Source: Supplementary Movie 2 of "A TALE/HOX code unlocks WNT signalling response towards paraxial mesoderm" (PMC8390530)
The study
The authors ask how mouse cells respond to WNT signals when they become paraxial mesoderm, the tissue that forms vertebrae and skeletal muscle, and test what the transcription factors PBX1 and PBX2 do in it. They use mouse embryos and epiblast stem cells (EpiSCs) differentiated in a dish towards pre-somitic mesoderm (PSM).

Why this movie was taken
To assess the migratory capacity of cells during differentiation. It shows EpiSCs lacking both PBX1 and PBX2 (Pbx-DKO); Supplementary Movie 1 is the wild-type counterpart. Cells were seeded sparsely on fibronectin-coated plastic. The protocol is 24 h in EpiSC medium, 12 h in anterior primitive streak medium, then 36 h in PSM medium. Single panel, grey transmitted-light images with no fluorescent marker, from an IncuCyte S3 incubator microscope, one image per hour for 3 days. No clock, scale bar or labels are visible in the first and last frames. Not stated: which Pbx-DKO line was filmed, and when media changes fall in the movie; frames may be repeated or blended.

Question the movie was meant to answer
How do cells without PBX1 and PBX2 move and arrange themselves in these differentiation conditions?

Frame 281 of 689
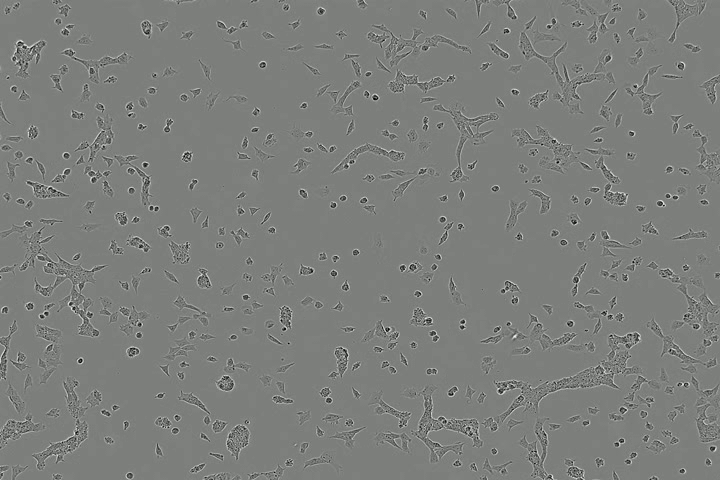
These are mouse epiblast stem cells, counterparts of the post-implantation epiblast, being pushed toward paraxial mesoderm without PBX1 and PBX2. In the embryo, WNT and its partner signals drive epiblast cells through the primitive streak, where they loosen E-cadherin-based contacts, undergo epithelial-to-mesenchymal transition and crawl away over a fibronectin-rich matrix to become pre-somitic mesoderm. PBX proteins are TALE-class homeodomain factors that bind DNA with partners, and PBX1 is reported to reach sites in transcriptionally inactive chromatin (PMC5306212). The movie asks whether cells lacking both still become motile, and whether they scatter or stay together.

The culture has already changed character. It began as sparse, mostly single spindle-shaped cells covering about a tenth of the field, which moved, multiplied and formed loose, spiky networks; now cells cover about a third. Within the last few hours part of the network has drawn into tight rounded clumps and smooth-edged multicellular cords with tapered ends, which implies stronger cell–cell adhesion or contraction. Many cells still sit alone, some spindle-shaped or drawn into several points, so they grip the fibronectin as migrating cells do. Scattered round, refractile cells are at their most numerous here and could be dividing, weakly attached or dying.

With one image per hour, this is about 28 h after the first image, so if filming began with the protocol the compaction follows the change to streak medium. That link is a guess, and shape alone does not establish fate.

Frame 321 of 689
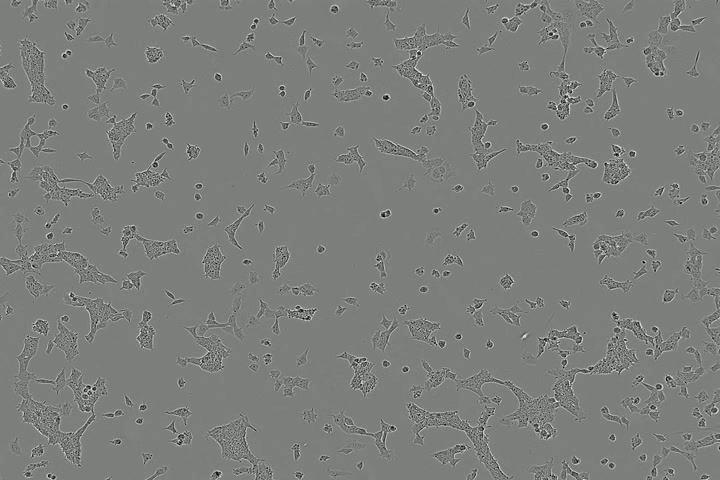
The cells first contract, then respread as fewer, larger groups. Over the first two hours clumps and cords tighten, so covered area dips by about a tenth and loose assemblies split into more separate pieces; over the next two hours the pieces flatten and join, area recovers and the number of pieces falls by about a third, from roughly 260 to 175. On the left, a branching chain draws into a smooth multicellular band that then broadens, while separate spindle cells nearby are replaced by compact, angular islands. Two hours are probably too short for division alone to explain so much regrouping, so collision followed by cadherin-based adhesion is the likelier cause.

The large rounded aggregate near the bottom edge flattens into a broad sheet with pointed corners, so its cells are viable and gripping fibronectin, probably as integrin adhesion and protrusion outweigh cortical contraction. The long cord at lower right thickens and changes shape, showing that these groups remain fluid.

So motility and strong cohesion coexist, with no net mesenchymal dispersal yet. Wild-type cells filmed the same way also form compact clumps at about this time, so the tightening itself is not peculiar to PBX loss; by now, however, the wild-type groups are already flattening and spreading beyond their earlier area.

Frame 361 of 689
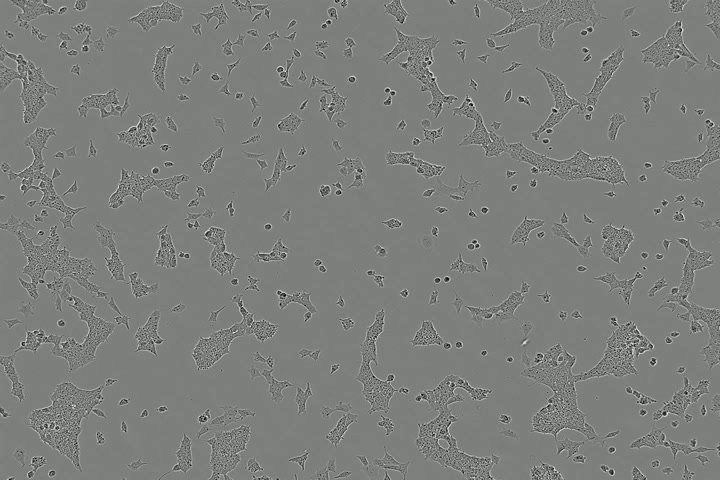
Coalescence dominates: the PBX-deficient groups behave like cohesive, slowly flowing tissue, mostly merging and rounding up rather than shedding cells. At upper right, a slanting chain and a neighbouring ragged band touch through a thin taper, part, and then join again into one long, smooth-edged sheet. At lower right, a side arm separates from its colony to become an open arc, which fills in and reaches the colony below, while another arm of the same colony shortens, bends and is drawn back into its body. The narrow multicellular neck between the two lobes of this colony persists, so its junctions hold as both reshape.

Tension already breaks some links. On the left, the neck between a branched network and the large sheet below is stretched thinner each hour and then snaps, leaving both ends blunt, as recoil would produce. Smooth, concave margins and arm retraction fit strong cell–cell adhesion combined with actomyosin tension, though neither is labelled here. Pointed corners show that the groups still anchor and protrude on fibronectin. Proliferation probably adds to the larger islands but would not pull in an arm.

Many single and spindle-shaped cells remain, so individual motility is intact. If mesenchymal dispersal is starting, it is not yet visible at the colony edges.

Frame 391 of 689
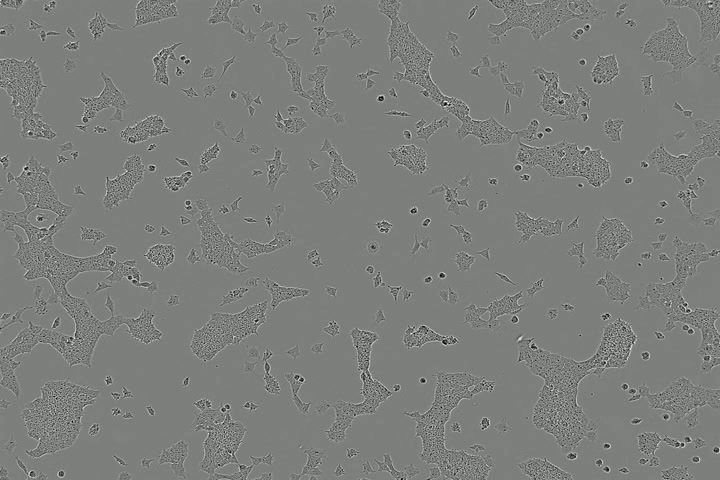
Tension inside these cohesive groups keeps exceeding what their narrow links can bear, so the tissue breaks as well as merges. The long band at upper right stays continuous at first, then thins at a waist and parts. Its right-hand piece shortens and thickens into a blunt slab, as expected if actomyosin contraction pulls against fibronectin anchorage and junctions or matrix grip give way. The V-shaped pair above it likewise separates into two compact clumps. So the join I described there was again not permanent.

Elsewhere coalescence continues: two small islands in the right-centre fuse, a branched one rounds into an oval, the lower-centre colony fills its gaps, and the neck between the lower-right colonies broadens. Division probably helps the thickening.

Splitting here is fission into cohesive sheets, not cell-by-cell EMT escape. If filming began with the protocol, this is about 39 h, possibly already in PSM medium, yet the colony edges show no clear wave of mesenchymal dispersal.

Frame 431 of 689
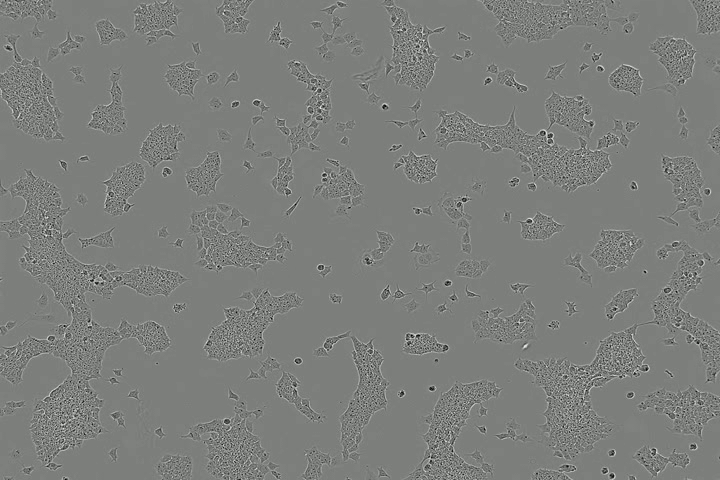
The PBX-deficient groups keep exchanging partners: tissue breaks at narrow links and rejoins at new contacts, as expected when contractile tension competes with persistent adhesion. The long upper-right band thins, then snaps higher up. Its upper part recoils into a compact island, while its lower part merges with the slab, so the break I described there was reversible. At far right, a small island reaches the long strip, is briefly tethered by a thin bridge, then sits apart again; the strip later touches the lower-right colony with a tapered process.

Fusion still wins overall. The left network closes its hole and rejoins the large colony below, the two centre-left islands become one, and the bent lower-centre cord straightens and thickens, probably helped by division.

A few cells, including some above a centre-left colony, look flatter and individually outlined, perhaps with looser contacts, but fate cannot be read from this. At roughly 43 h, on the same timing assumption, most tissue remains in cohesive sheets, without broad mesenchymal dispersal.

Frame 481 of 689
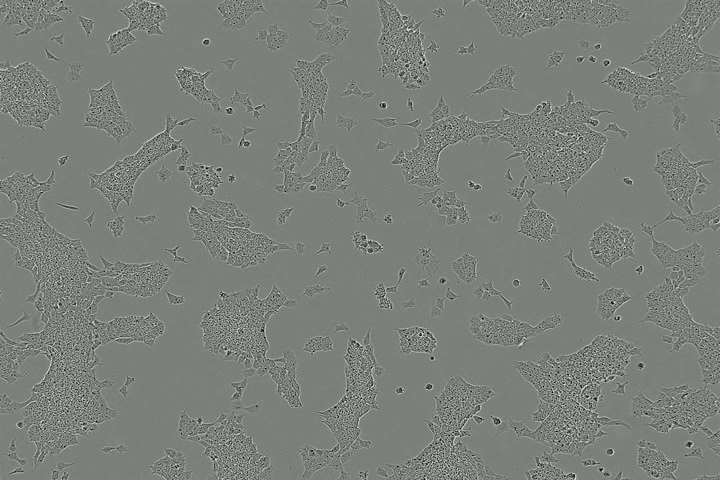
Cohesion still wins over dispersal: the PBX-deficient colonies rebuild their contacts and consolidate into fewer, larger sheets. At lower right, the neck between the joined colonies fills until they read as one tissue, while the strip's tapered process lets go. Two left-hand islands fuse into a slanting band, and the upper-right slab merges with the island above it.

Contacts remain conditional. The short lower-centre cord joins the longer one beside it, then the colony above, briefly making a continuous U-shaped bridge. The link to the long cord then parts, but the upper one holds, probably because tension falls on the narrowest, weakest junctions.

The flat, individually outlined cells above the centre-left colony, which I thought might be loosening, are now replaced by a compact colony edge, so they did not herald dispersal. At roughly 48 h on the same timing assumption, spindle-shaped single cells persist, so motility is not lost, but the colonies are not dissolving into individual migrants. Growth by division probably helps them fill.

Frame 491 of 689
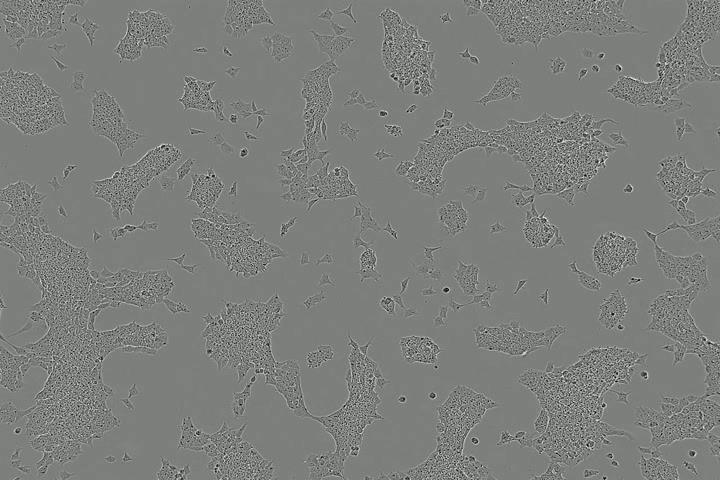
The PBX-deficient tissue re-forms contacts it recently lost, so its breaks are not commitments to disperse. Below the lower-centre colony, the hanging lobe extends into a taper and meets the long cord again, restoring the U-shaped bridge that had parted. Cells at the two facing edges probably crawled over fibronectin until cadherins could engage; the smooth concave arc left behind suggests that the new link already bears tension. The hourly image step hides the order of these events.

Elsewhere, two upper-left islands become one, a small island reaches the colony beneath it, and a ragged cluster right of centre compacts into an oval. The slanting left-hand band loses its tapered upper tip and ends bluntly, consistent with contraction or cells detaching there. Internal seams in the lower-right colony fade, as if its cells have settled into one sheet.

Angular single cells are still present and changing position, so crawling continues, but at about 49 h on the same timing assumption there is still no broad dispersal.

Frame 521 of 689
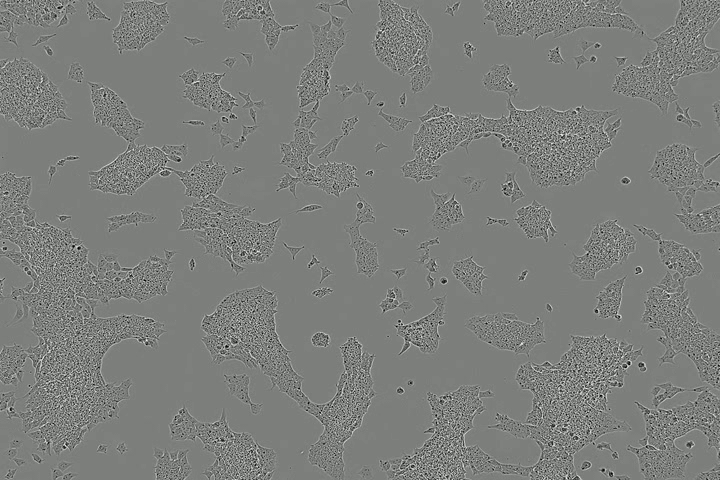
The PBX-deficient tissue is now reinforcing its links rather than merely making them. The U-shaped bridge, a thin thread three hours ago, has become a band many cells wide, while the colony at its left end smooths into a dome that tapers into it. Division alone would hardly widen it this fast, so cells probably flow in from both sides, with cadherin contacts and cortical tension smoothing the margin. This supports my reading that the link could bear load.

The big left colony behaves similarly: its lower side arm absorbs the strip beside it, leaving a smooth concave edge. At centre-left, the slanting slab comes into contact with two neighbours, and a new bridge joins the bottom colony to the lower-right one.

Contacts still fail locally, as the lobe below the dome breaks off as a small flat sheet. The round right-hand aggregate spreads and turns angular, so matrix adhesion works. Flat, outlined cells fringe the upper left arm but stay attached. At about 52 h on the same timing assumption, there is still no broad dispersal.

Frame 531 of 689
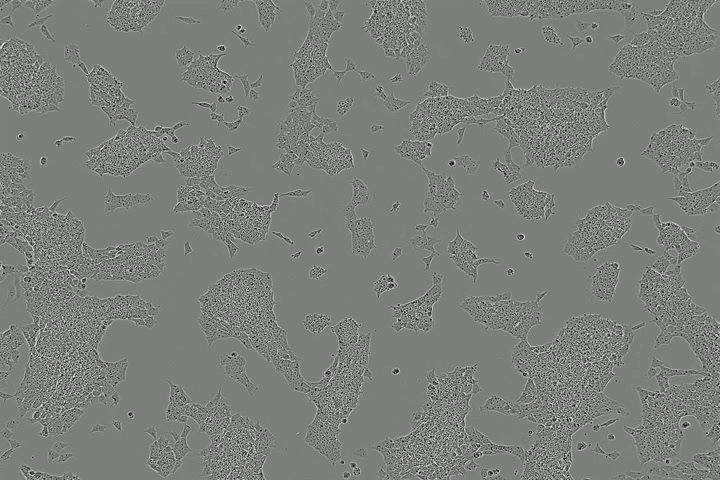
The PBX-deficient tissue reabsorbs its loosely packed edge cells within about an hour, so flattening at a margin is not the first step of dispersal here. The flat, outlined cells along the big left colony's upper arm are replaced by denser tissue with a smoother edge, probably because neighbours pull them in by cadherin contact and cortical contraction; too little time has passed for division to explain it.

Contacts keep being made and lost. The oval colony on the right reaches the lower-right colony through a taper, and a spindle-shaped cell near the centre-left slab now lies end-on to its corner. The lower-left lobe of the upper-right sheet breaks away as a compact island, joined to the island below by a thin thread. The U-shaped bridge holds.

The small round clump beside that bridge flattens and widens, so its cells still grip and spread on fibronectin. At about 53 h on the same timing assumption, cohesion still prevails.

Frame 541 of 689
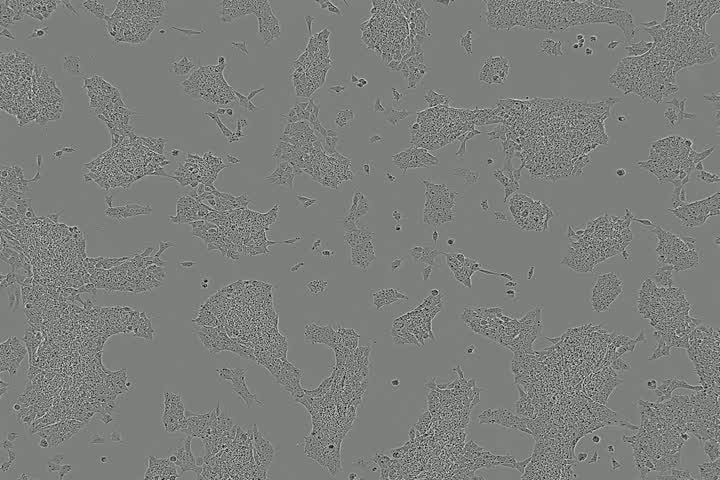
The PBX-deficient tissue is drawing its nearest neighbours into continuous sheets while shedding its weakest links. The small clump beside the U-shaped bridge, which had been spreading, is now part of the bridge's right arm, whose top hooks toward where the clump lay. Spreading probably brought its edge within reach for cadherin contacts to form. Two upper-left islands likewise join through a broad neck, and the junction between the lower-right colony and its left-hand neighbour thickens. Within about an hour, migration and tissue flow explain this better than division.

Narrow attachments fail, and the freed tissue compacts. The island held by a thread above the upper-right sheet rounds up, and a band near the top, left of centre, leaves a tapered tip where it has parted, consistent with contractile recoil.

Protrusion continues too: a central island sends a thin strand toward several small cells, and the lower-right colony extends a tapered process toward the tissue at far right. A few cells may be venturing out here, but at about 54 h on the same timing assumption there is no general dispersal.

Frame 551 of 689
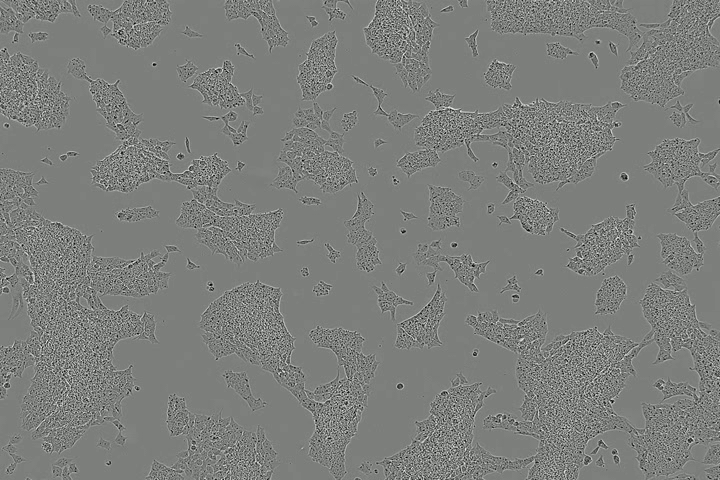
The PBX-deficient tissue tests open ground with protrusions, then either pulls them back or turns them into contacts. The central island's thin strand is gone and its body is more compact and angular, while the cells near the strand's far end now form a small spread cluster. So the possible venturing-out I noted mostly ended in retraction, perhaps leaving a few cells behind. The centre-left slab also loses its strand, with a spindle-shaped cell lying just beyond.

By contrast, the lower-right colony's taper now appears to reach the far-right tissue, and the upper-left island touches a small cluster. The link between the right-hand oval colony and its neighbour has parted, and both ends are blunter, as contractile recoil would produce.

Near the top, some round cells are replaced by spindle-shaped or flattened ones, so at least some were probably viable cells respreading, perhaps after division. At about 55 h on the same timing assumption, individual cells can crawl, but the sheets remain cohesive.

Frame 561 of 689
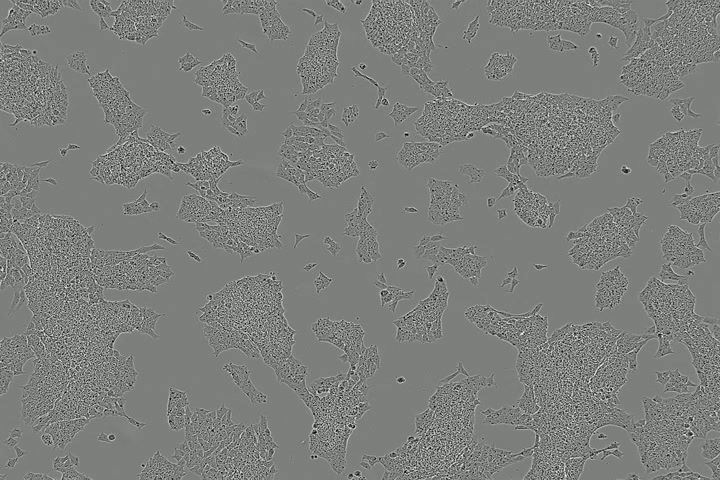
The PBX-deficient tissue is closing its internal gaps, while only an occasional cell may leave its edge. The two lobes of the upper-right sheet, split by a cleft an hour ago, now form one mass along a smooth concave margin, and the thin process beneath is gone. The tail of the colony above stretches down to this sheet, apparently through a small cluster that lay between them. In the big left colony, the small hole where two side arms meet fills. Cells probably crawl or are pulled inward until cadherin contacts form; an hour is too short for division to explain this.

At the upper side arm's tip, the loose cells are drawn into a smooth taper, and a spindle-shaped cell or pair now lies just beyond. It may be the tip cell detaching, but hourly images cannot trace it. A nearby angular cell is replaced by a spindle, consistent with repolarisation and crawling. At about 56 h on the same timing assumption, such single movers remain exceptions.

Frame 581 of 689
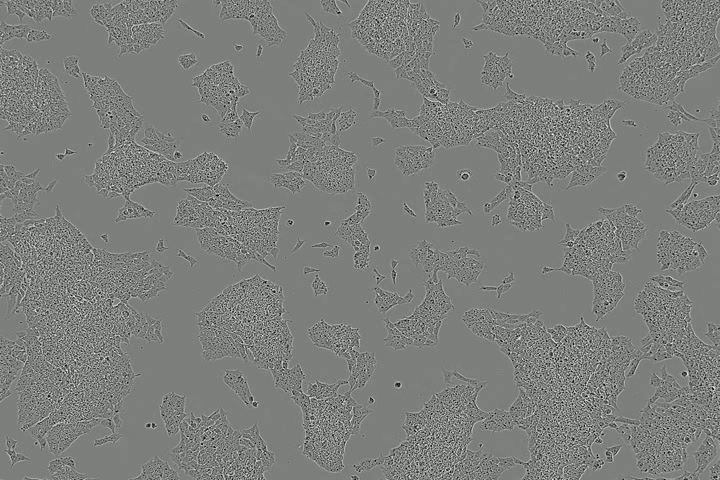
The PBX-deficient tissue is turning narrow contacts into load-bearing tissue and filling the notches in its outline, so cohesion strengthens late in the protocol. The big left colony absorbs its upper side arm: the cleft between them becomes one smooth slope, and the bay lower on its flank fills. On the right, the oval colony meets the island below within about an hour, then the join broadens. The upper-left neck thickens only in the second hour. Flow of cells along tensed margins, with division adding some, probably explains this.

A small island beneath that neck first compacts to an oval, then spreads and connects to the colony above by a thin thread, so the same cells contract and re-protrude within hours.

The U-shaped bridge is less secure than I suggested, since its right arm thins to narrow strands. A few single spindle-shaped cells change shape and position in the gaps, but at about 58 h on the same timing assumption they remain a minority.

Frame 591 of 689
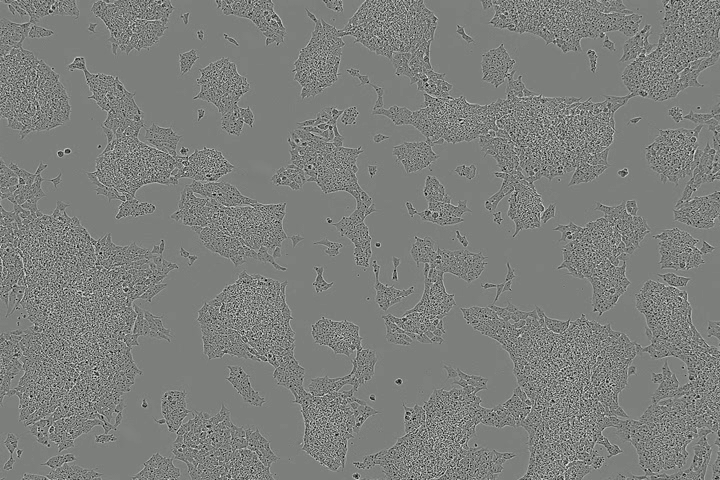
The PBX-deficient tissue turns short gaps into bridges within about an hour. At centre, the rounded colony and the cord beneath it, separate before, now join through a slanting neck. A pulled-out corner of the large upper-right sheet reaches the colony beyond it, and the upper-left band makes contact with the small cluster at its tip. Crawling or protrusion across fibronectin, followed by cadherin engagement, probably does this; division is too slow.

The lower-right colony takes in the elongated cells along its upper arm and right flank, leaving smoother margins, while its neighbour above withdraws a long process. Elongated shape at an edge therefore need not lead to escape.

Loosening is local. On the big left colony's flank, the edge that had just smoothed begins to fray, as elongated cells stand out and a cleft opens above its lower side arm. The rounded colony's upper fringe also opens into outlined strips, so one group can gain a contact at one end while losing cohesion at the other. Nearby, a few separate cells stretch into a thin, branched group, showing active protrusion. At about 59 h on the same timing assumption, general dispersal is still absent.

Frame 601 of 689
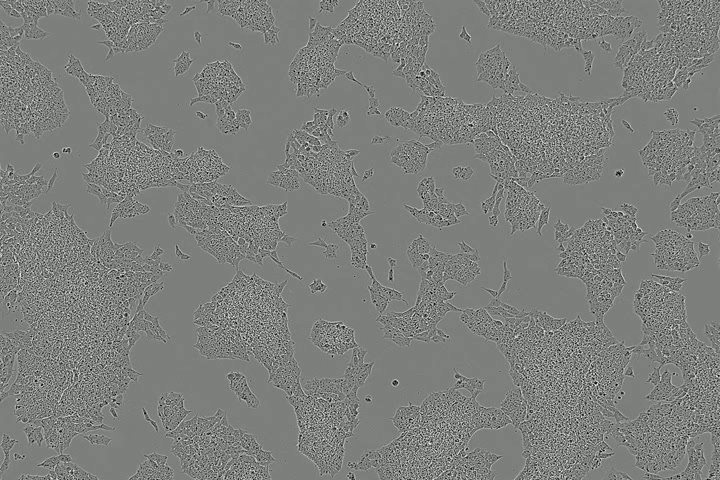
The PBX-deficient tissue is knitting neighbouring colonies together while dropping its weakest links, all within about an hour. New links now tie roughly half to two-thirds of the tissue into one connected mass, against about a quarter an hour ago. The slanting slab joins the colony above it and meets the one below through a short taper, while the neck between that upper colony and its right lobe becomes dense tissue. The cord beneath the rounded colony reaches the small group below by a thin strand, and the central colony now appears to touch the lower-right one. Crawling and protrusion followed by cadherin contact explain this better than division.

The thinning right arm of the U-shaped bridge fails: its hooked top separates and rounds into an oval, as contractile recoil would produce. Near the top, a thin strand lets go of the upper-right sheet and now links to the colony above.

The thin branched cells I noted draw into a line reaching the lower-right colony, so protrusion here again leads to attachment. Beside the big left colony, the flank cells lengthen along a widening slit but stay attached at their ends. A spindle trails from the slab, but at about 60 h on the same timing assumption, dispersal remains exceptional.

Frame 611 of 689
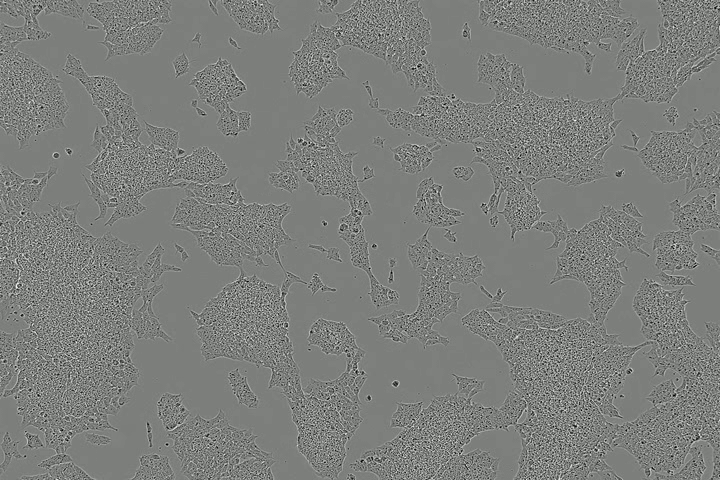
The PBX-deficient tissue again reverses some of its own breaks within an hour, so separation remains temporary. The oval that recoiled from the U-shaped bridge is back in contact with the right arm, through a short neck. The island above the upper-right sheet turns its tapered contact into a broad join, and the slab gains a second strand to the colony below, apparently through the spindle that trailed from it. Reach across fibronectin, followed by cadherin contact, probably does this.

Other links fail: the central colony's tentative touch with the lower-right one is lost, and the thin strand lets go of the colony above the upper-right sheet. The line of branched cells shortens to a few spindles just off the lower-right colony, so its attachment was brief. That colony's elongated upper cells align in a smooth band, while its rightward taper is drawn longer, probably under tension.

The big left colony's flank loosens further, into two spiky, multi-pointed groups that have pulled partly clear of the dense edge but remain joined to it. At about 61 h on the same timing assumption, motile single cells remain few.

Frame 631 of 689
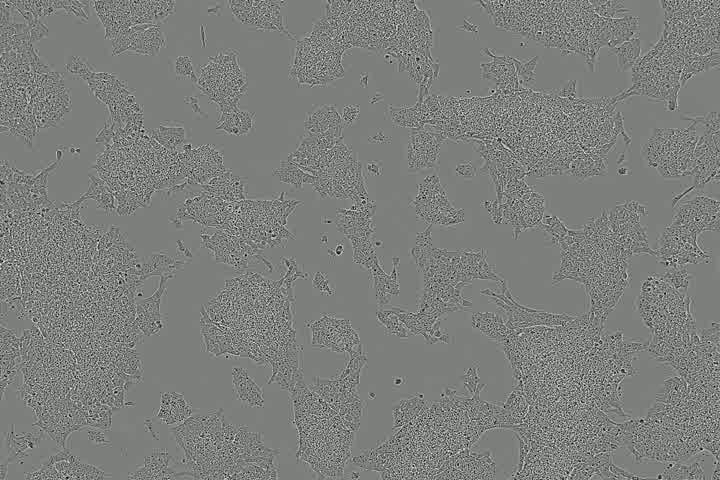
The PBX-deficient tissue is bridging another gap, this time through cells that stretch and align instead of escaping. In the first hour the central colony sends a tapered process toward the few spindles off the lower-right colony, whose elongated upper cells reach out in turn; in the second they form one long, curved strand, opening a cleft behind it on the colony's shoulder. This revives the contact I had reported lost. Alignment along the strand fits stretching by actomyosin tension, with cadherin junctions probably holding its ends.

Links also appear between the big left colony and the one above it (from the first hour), and at the left end of the upper-right sheet, which the nearby small cluster and the tail above now meet. Meanwhile the strands from the slab to the colony below part, leaving tapered remnants.

The island above the upper-right sheet turns spiky and spread, elongated cells trail along that sheet's right flank, and on the big left colony's flank the two spiky groups arch around a widening hole, so protrusion is active at edges. At about 63 h on the same timing assumption, this is not general dispersal.

